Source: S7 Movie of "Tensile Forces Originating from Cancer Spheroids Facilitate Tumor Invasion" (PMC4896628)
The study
The authors embed multicellular spheroids of CT26 mouse colon carcinoma cells in a collagen I gel, a model of the matrix around a tumour, and film how cells and collagen behave, asking how mechanical tension in the gel relates to invasion.

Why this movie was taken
It belongs to the macrosurgery experiments. The gel, attached to the dish only at its bottom, is cut with a scalpel on one side of the spheroid, 100-300 µm away, to create a free edge there; in the experiment the text links to this movie, the cut is made right after polymerisation. Single panel. Green: cytoplasmic GFP in the CT26 cells. The collagen itself is not visible. Red line: a drawn line marking the cut edge, not fluorescence. Each frame is a z projection of a 50 µm stack (spinning disk). 73 frames, printed clock 0 to 72 h, so about 1 h apart. No scale bar; spheroids in the study start at about 300-350 µm across.

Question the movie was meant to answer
How do the spheroid, its cells and the cut edge behave over time, and does cell outgrowth depend on direction relative to the cut?

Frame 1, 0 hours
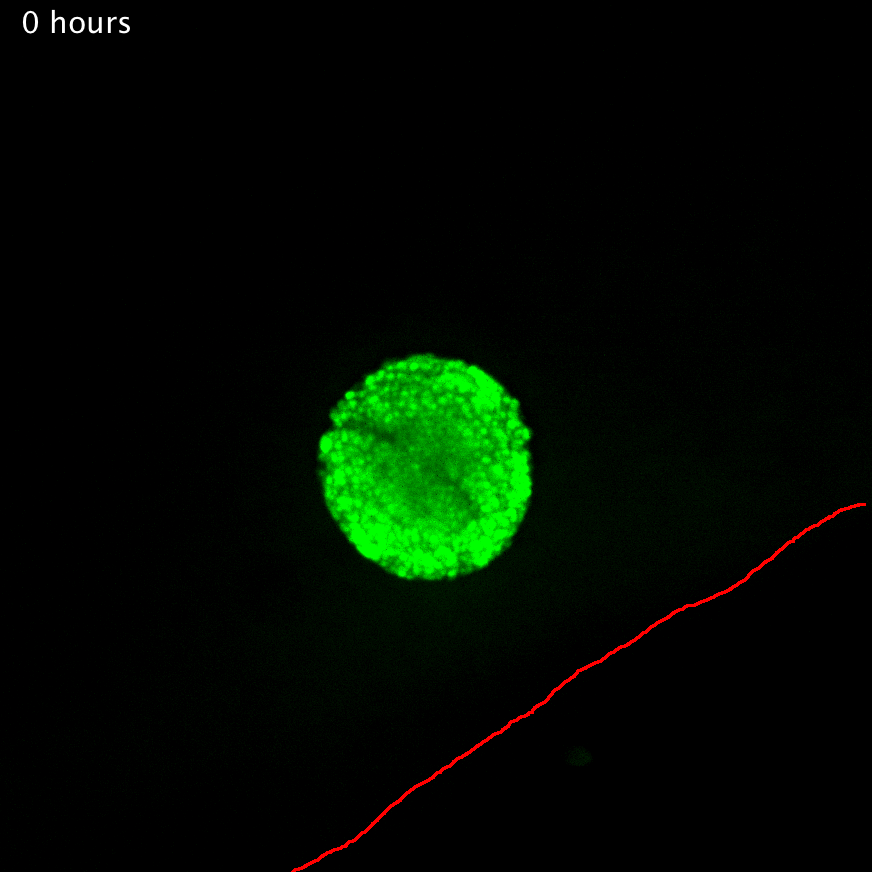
CT26 carcinoma cells, held together by cell-cell adhesion, form a compact spheroid embedded in collagen I, an unlabelled fibre network that gives them both a foothold and a mechanical load. In such gels, cells generally grip fibres through integrins and pull with actomyosin. Where the gel is anchored, it resists and tension builds along the fibres, which can align and guide cells outward. Where it ends freely, it can yield and be drawn in. This gel is held only at its bottom, so the cut gives one flank a compliant boundary while the opposite side stays continuous with the rest of the gel. The test is whether cells leave equally in all directions, and whether the free edge moves under their pull.

At time zero the cells have not visibly invaded. Cytoplasmic GFP shows rounded, tightly packed cells ending at a nearly circular, slightly bumpy border, with no protrusions or escaped cells on either the cut-facing or the far side. The marked edge lies roughly 0.6 spheroid diameters from the nearest cells, probably about 200 µm. The dimmer core may hold less healthy cells, but light loss through dense tissue could also explain it, so it is not evidence of necrosis.

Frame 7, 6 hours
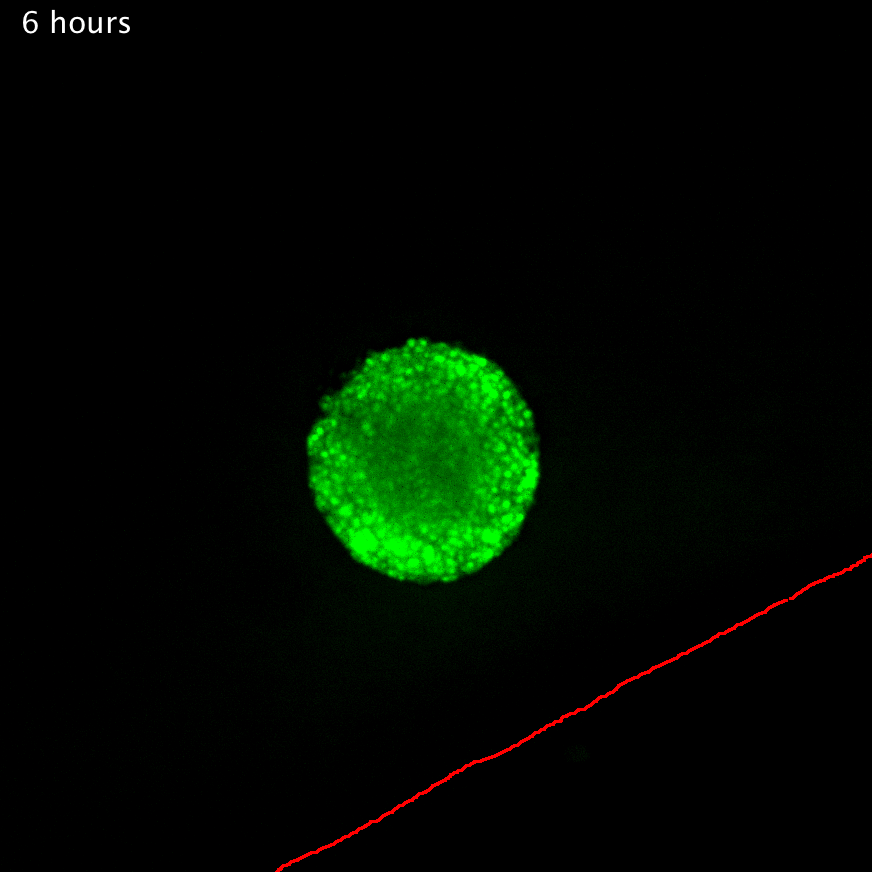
The spheroid is loosening and swelling, but it has not yet invaded. Its diameter rises by about 6%, mostly in the first three hours and more slowly after that. Proliferation could supply much of this volume, but the early rapid phase suggests that relaxation of the aggregate and cell spreading into the new matrix also contribute. The swelling has no clear direction: the far border seems to advance more than the cut-facing one, but debris lying beyond the cut shifts the same way by the same amount, so drift of the field explains the difference. Cells stay rounded and cohesive; a few dim ones sit loosely on the far shoulder, without elongated protrusions, so they are at most an early hint of outgrowth.

The gel's free edge is not being pulled in. Its trace jumps some 40 µm outward in the first two hours, then fluctuates, but the faint haze inside the gel keeps its own boundary at the cut nearly unchanged. The jump is therefore more likely uncertain tracing than swelling of the gel, and cell traction is still too weak to retract the edge visibly.

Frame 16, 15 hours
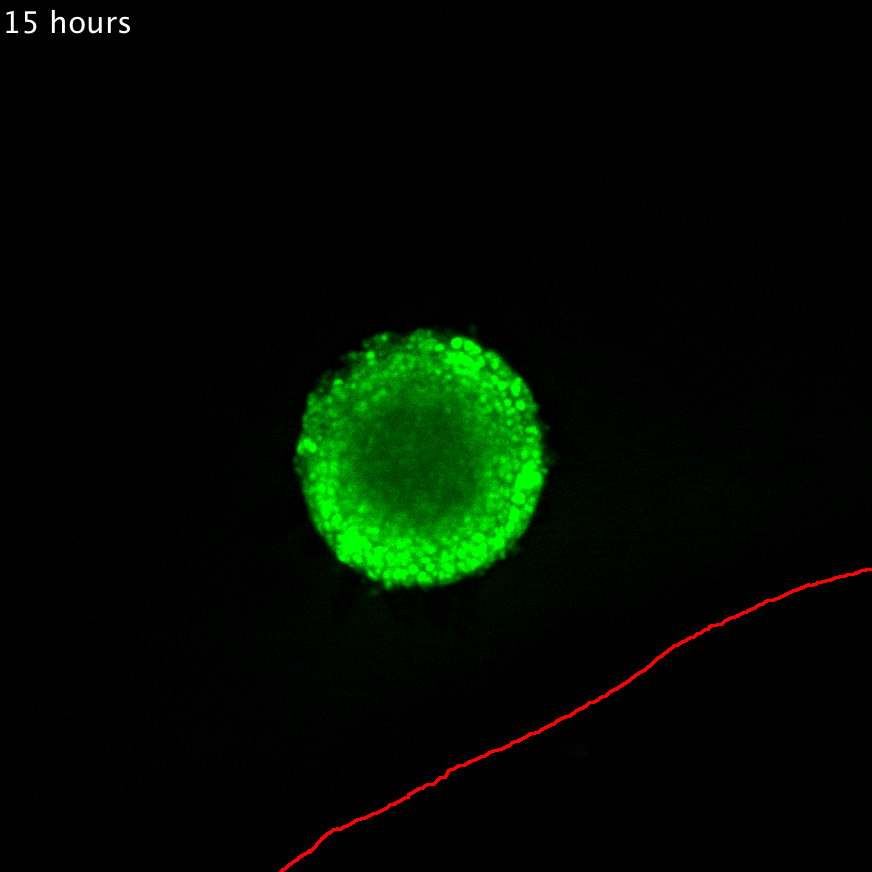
The spheroid is still growing as one cohesive mass, but a few of its border cells have probably begun to leave it. Its diameter rises by another 7% or so over nine hours, slower than the initial swelling and compatible with proliferation.

From about 9-12 hours, cell-sized dark spots, some with a faintly GFP-positive centre, appear in the weak haze of the gel, first beside one flank and by 15 hours in a row just outside the cut-facing border. They look like cells too dim to register directly that displace the haze as they enter the collagen. This timing fits an uncut CT26 spheroid filmed in the same study, whose first single cells have left by 12 hours, though without collagen or bright-field contrast here it remains an inference. The border also roughens, with faint, short projections on the flanks and the cut-facing side. No bright cell has detached, and the far side has too little haze to reveal such dark cells, so no directional preference can be read yet.

The contrast between rim and core sharpens: GFP brightens in rim cells while the core dims. Poor oxygen supply, which also limits GFP maturation, or declining core health could contribute, but so could more light loss through a thicker spheroid.

The cut edge fluctuates without net retraction, so there is still no sign of traction strong enough to draw it in.

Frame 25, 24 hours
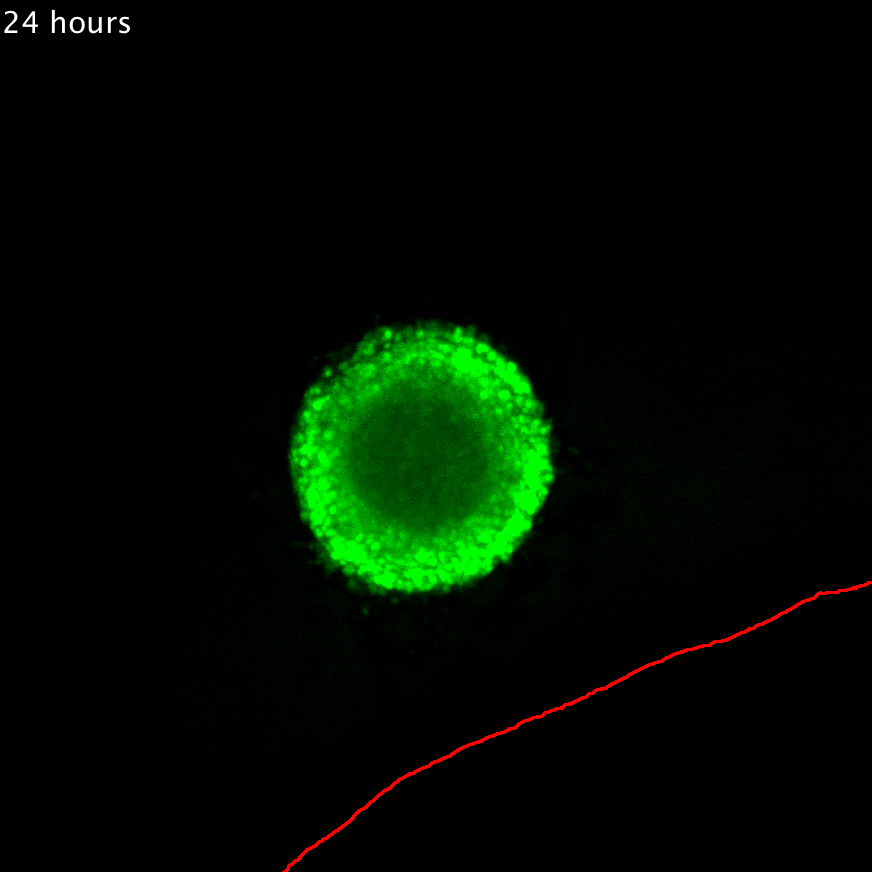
The border cells appear to be invading as scattered single cells, while the spheroid behind them keeps growing as a cohesive mass. Its diameter rises by another 5-6%, roughly 17% in volume if growth is equal in depth, which continued proliferation could readily supply.

The cell-sized dark spots in the gel's haze multiply from about 18 hours and reach up to roughly 100 µm beyond the border by 24 hours. Several now carry a dim GFP-positive centre, which supports reading them as weakly visible cells rather than gaps in the gel. They lie around the cut-facing border and both flanks, so the compliant side does not exclude these first invaders. Whether they favour it is unproven, because the haze that reveals them is strongest there and almost absent on the far side, where only a few dim specks show. Short GFP-positive projections also edge the cut-facing and flanking borders.

The dim core becomes more uniform and sharply bounded, with a bright rim probably about 80 µm deep. Limited oxygen or nutrients could produce this, but optical loss remains possible.

The cut edge wavers without net retraction opposite the spheroid, so these few invaders exert no pull detectable there.

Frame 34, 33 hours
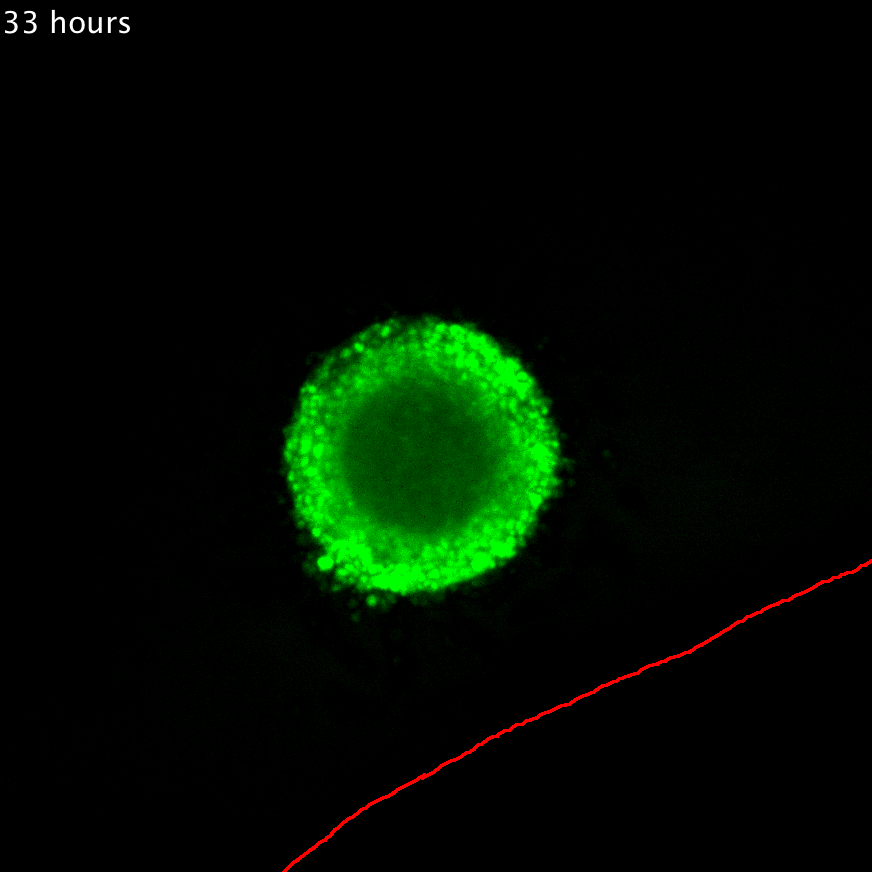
The spheroid still grows mainly as a cohesive mass, while its border cells loosen in places and scattered dim cells persist in the gel around it. Diameter rises only about 4% in nine hours, slower than before. The dim core widens while the bright rim keeps roughly the same depth, as expected if oxygen or nutrients support only an outer shell, though optical loss could still mimic this.

Bright outgrowth is patchy. Fine projections and dim specks come and go along the cut-facing border. By 32-33 hours, a bright, rounded cell or small clump bulges from one end of that border, with a few rounded cells loosely attached nearby. Such rounding could reflect weakened cohesion, division or dying cells being shed, so it is not proof of migration. Beyond this border and both flanks, the cell-sized dark spots with dim GFP centres remain, so invaders lie toward the cut as well as along it, with no clear preference.

The cut edge may be starting to yield. It approaches and recedes between hours, but on average lies some 20 µm closer to the spheroid than over the previous nine hours. Traction from the spheroid and its first invaders could do this: in an uncut gel of the same study, beads move toward a CT26 spheroid well before this age. The shift is still small beside the hourly scatter of the trace.

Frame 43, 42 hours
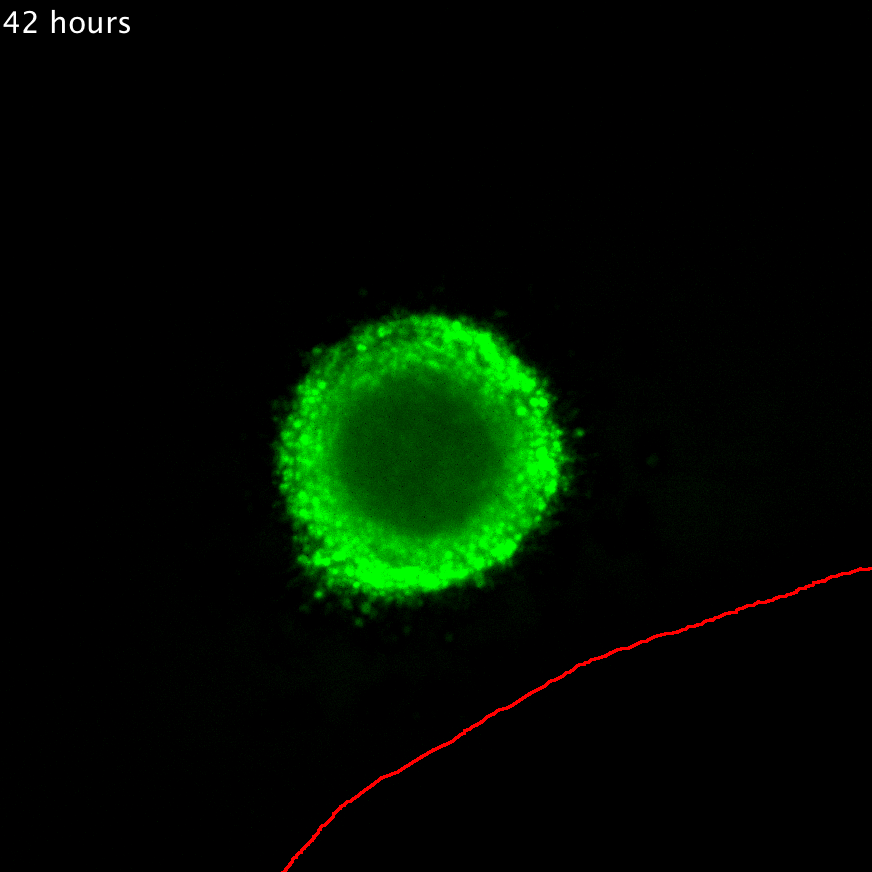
The border cells are now invading more convincingly: they extend thin projections around much of the rim and release a few scattered cells, while the spheroid itself grows only about 4% in diameter. From about 38 hours, fine spikes fringe both flanks, which fits cells gripping fibres and pulling themselves outward. The bright bulge at one end of the cut-facing border breaks up and dims by about 38 hours as loose cells spread nearby, so local loosening or shedding is as likely as migration.

One dim speck beyond the flank appears to move outward by perhaps 60 µm, mostly between 33 and 36 hours, plausible for a migrating cell if it is the same one. Other specks lie toward the cut and on the far side, so outgrowth is spreading around the spheroid without a proven direction.

The dim core widens in proportion to the spheroid, so the bright rim keeps its depth of probably 80-90 µm.

The cut edge bows toward the spheroid at 36 and 42 hours but straightens in between. On average it holds the position, about 25 µm inward of its first-day level, that it reached in the previous nine hours, without retracting further.

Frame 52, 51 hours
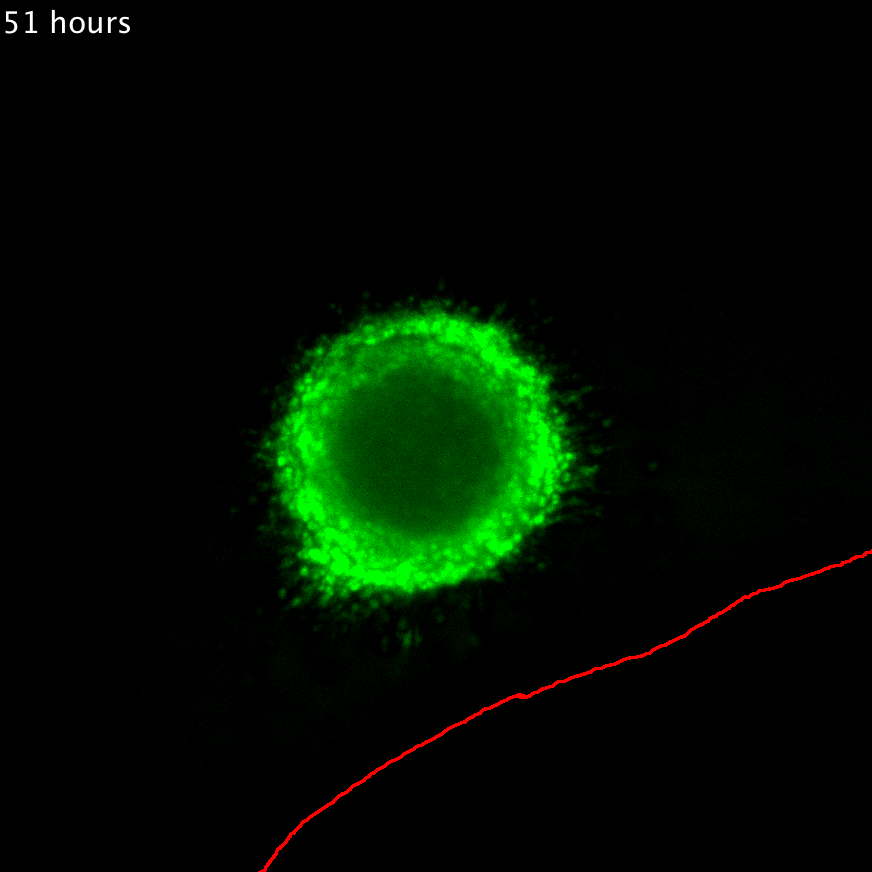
The border cells have moved from probing to sustained invasion. Short spikes lengthen steadily, most clearly after about 46 hours, into radial strands and elongated cells reaching perhaps 50-70 µm, as expected if cells pull themselves along collagen fibres. The compact body hardly widens, so the change is now mainly at its margin, where cells leave the mass.

Outgrowth is uneven. Strands are longest on the flank beside the cut's near end and on the shoulder at the other end of the cut-facing border. They are short on the border directly facing the cut, and just as modest on the far side. This hints at a bias roughly parallel to the edge, which would fit tension relieved perpendicular to a free boundary but retained along it. However, scattered dim cells already lie in the gel toward the cut, so the bias concerns the bright strands, and patchy cohesion could also explain the pattern.

The dim speck beyond the flank has stayed put, weakening my earlier reading of it as a steadily migrating cell. The cut edge still fluctuates from hour to hour, but its average position opposite the spheroid creeps perhaps another 10 µm inward, so the gel may be yielding further as invasion strengthens.

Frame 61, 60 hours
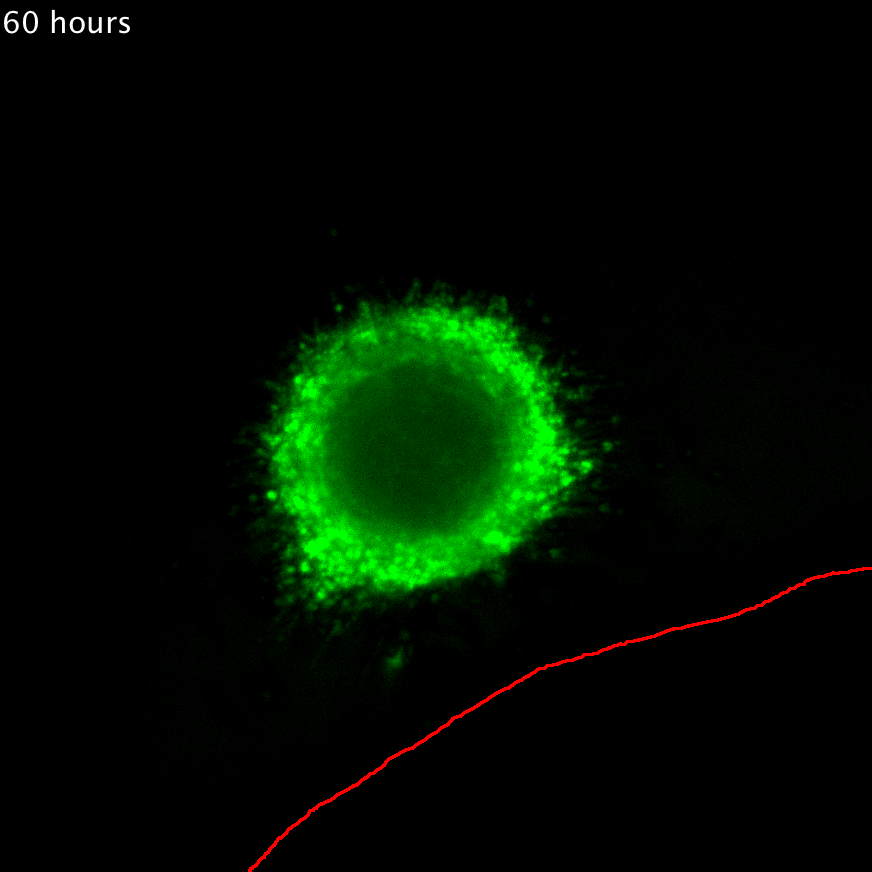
The border cells are strengthening a sustained but uneven invasion. The spheroid has turned angular as cell-rich shoulders push out at the two ends of the cut-facing border, while the border between them stays smooth and nearly straight with few short strands. This supports the bias roughly parallel to the edge, probably because collagen tension persists along that axis, though fibre alignment is not visible here and locally weak cohesion could contribute. Far-side strands change little.

Individual cells escape the pattern. A dim GFP-positive speck beyond the far border moves outward by perhaps 60 µm between 57 and 60 hours, fast but plausible for a single migrating cell. An elongated cell or small group toward the cut advances some 30-40 µm over nine hours, and scattered dim cells lie around it, so the compliant side permits migration.

The gel is now visibly being drawn in. The cut edge still wavers hourly, but opposite the spheroid its average position moves about 25 µm inward in these nine hours, and it stays bowed toward the spheroid instead of straightening. Such an inward bow centred on the spheroid fits cell traction hauling the compliant boundary. The dim core hardly changes.

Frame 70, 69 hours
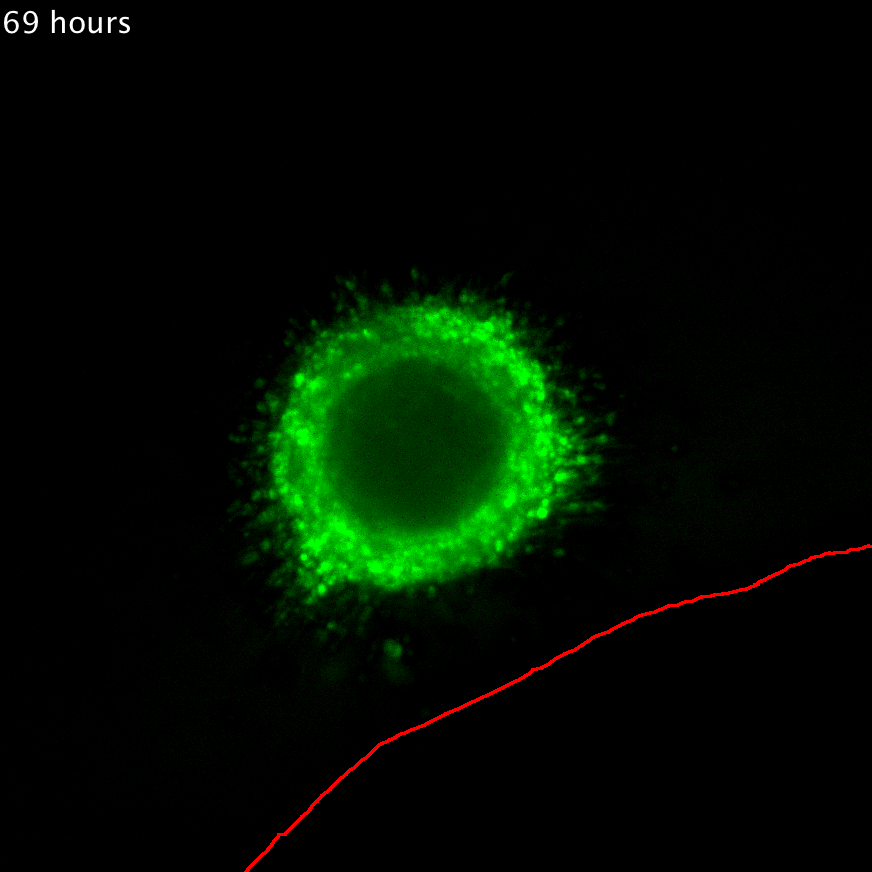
The border cells keep invading and increasingly separate from the mass. The fringe, continuous with the rim at 60 hours, now breaks up into distinct rounded and elongated GFP-positive cells, many in radial files, which fits cells following one another along fibres or paths opened by leaders. The compact body stops widening but keeps its angular shape, with shoulders at both ends of the cut-facing border. Cell loss may now offset proliferation.

The fringe advances some 10-20 µm on the flank far from the cut's near end and on the far side, so outgrowth is not strictly parallel to the edge. The border directly facing the cut remains the exception, with few bright cells leaving it, consistent with too little tension there to guide them.

The isolated cell or group toward the cut stalls or slips back slightly, and the far speck is no longer traceable, weakening my earlier readings of both as steady migrants. The core is essentially unchanged. The cut edge averages another 15 µm closer opposite the spheroid and remains bowed, so the gel is still being drawn in, although part of this shift may be drift, since the spheroid's own centre moves a few micrometres away from the cut.

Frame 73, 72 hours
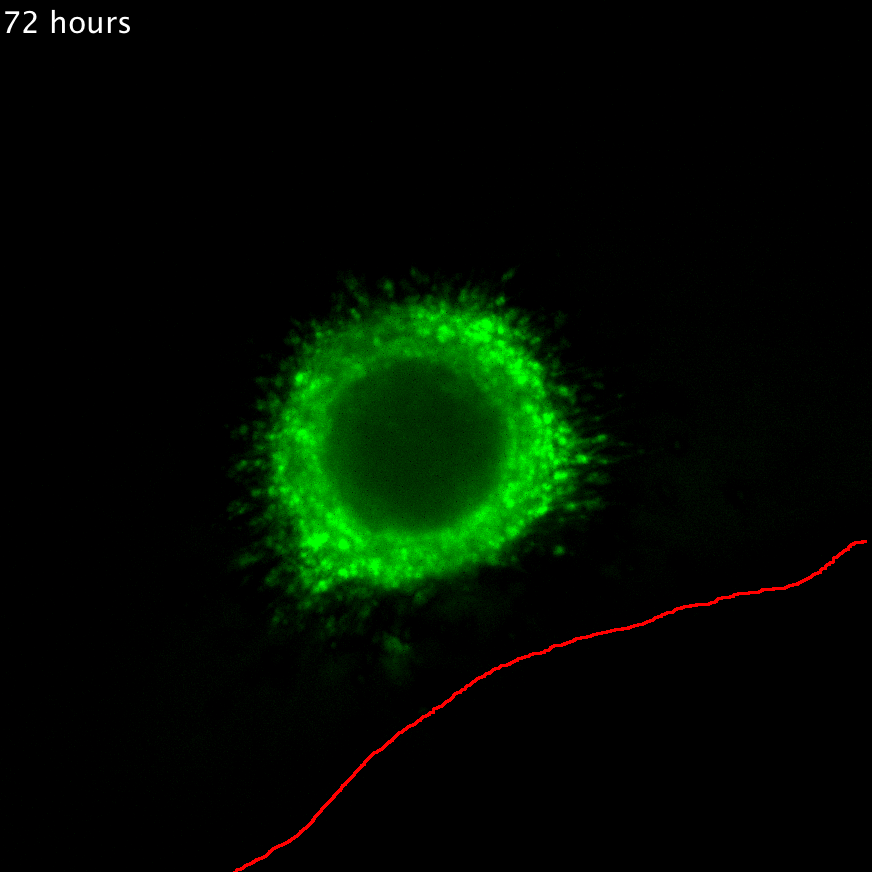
The border cells keep their invasive fringe but gain little new ground in these three hours. Most cell files stay in place. Beside the cut, one faint, thin strand extends beyond the fringe, perhaps a protrusion or a stretched leader cell exploring the collagen. GFP dims slightly in parts of the rim, too little to separate bleaching or focus from cell change. The isolated group toward the cut becomes fainter and more diffuse without advancing, so it may be dying, deforming or leaving focus.

The outcome is directional but not simply parallel to the edge: bright cells leave both flanks, the far side and above all the shoulders at either end of the cut-facing border, while the stretch directly facing the cut stays smooth, with only scattered cells beyond it. Low tension and poorly aligned fibres near the compliant boundary could explain this, but neither is visible here.

The gel edge now lies closer to the spheroid than at any earlier stage and stays bowed toward it. The gap has narrowed from about 200 µm to 150 µm since the start, mainly because the edge moved in: the cut-facing border itself has hardly advanced, so cell traction probably retracted the gel.

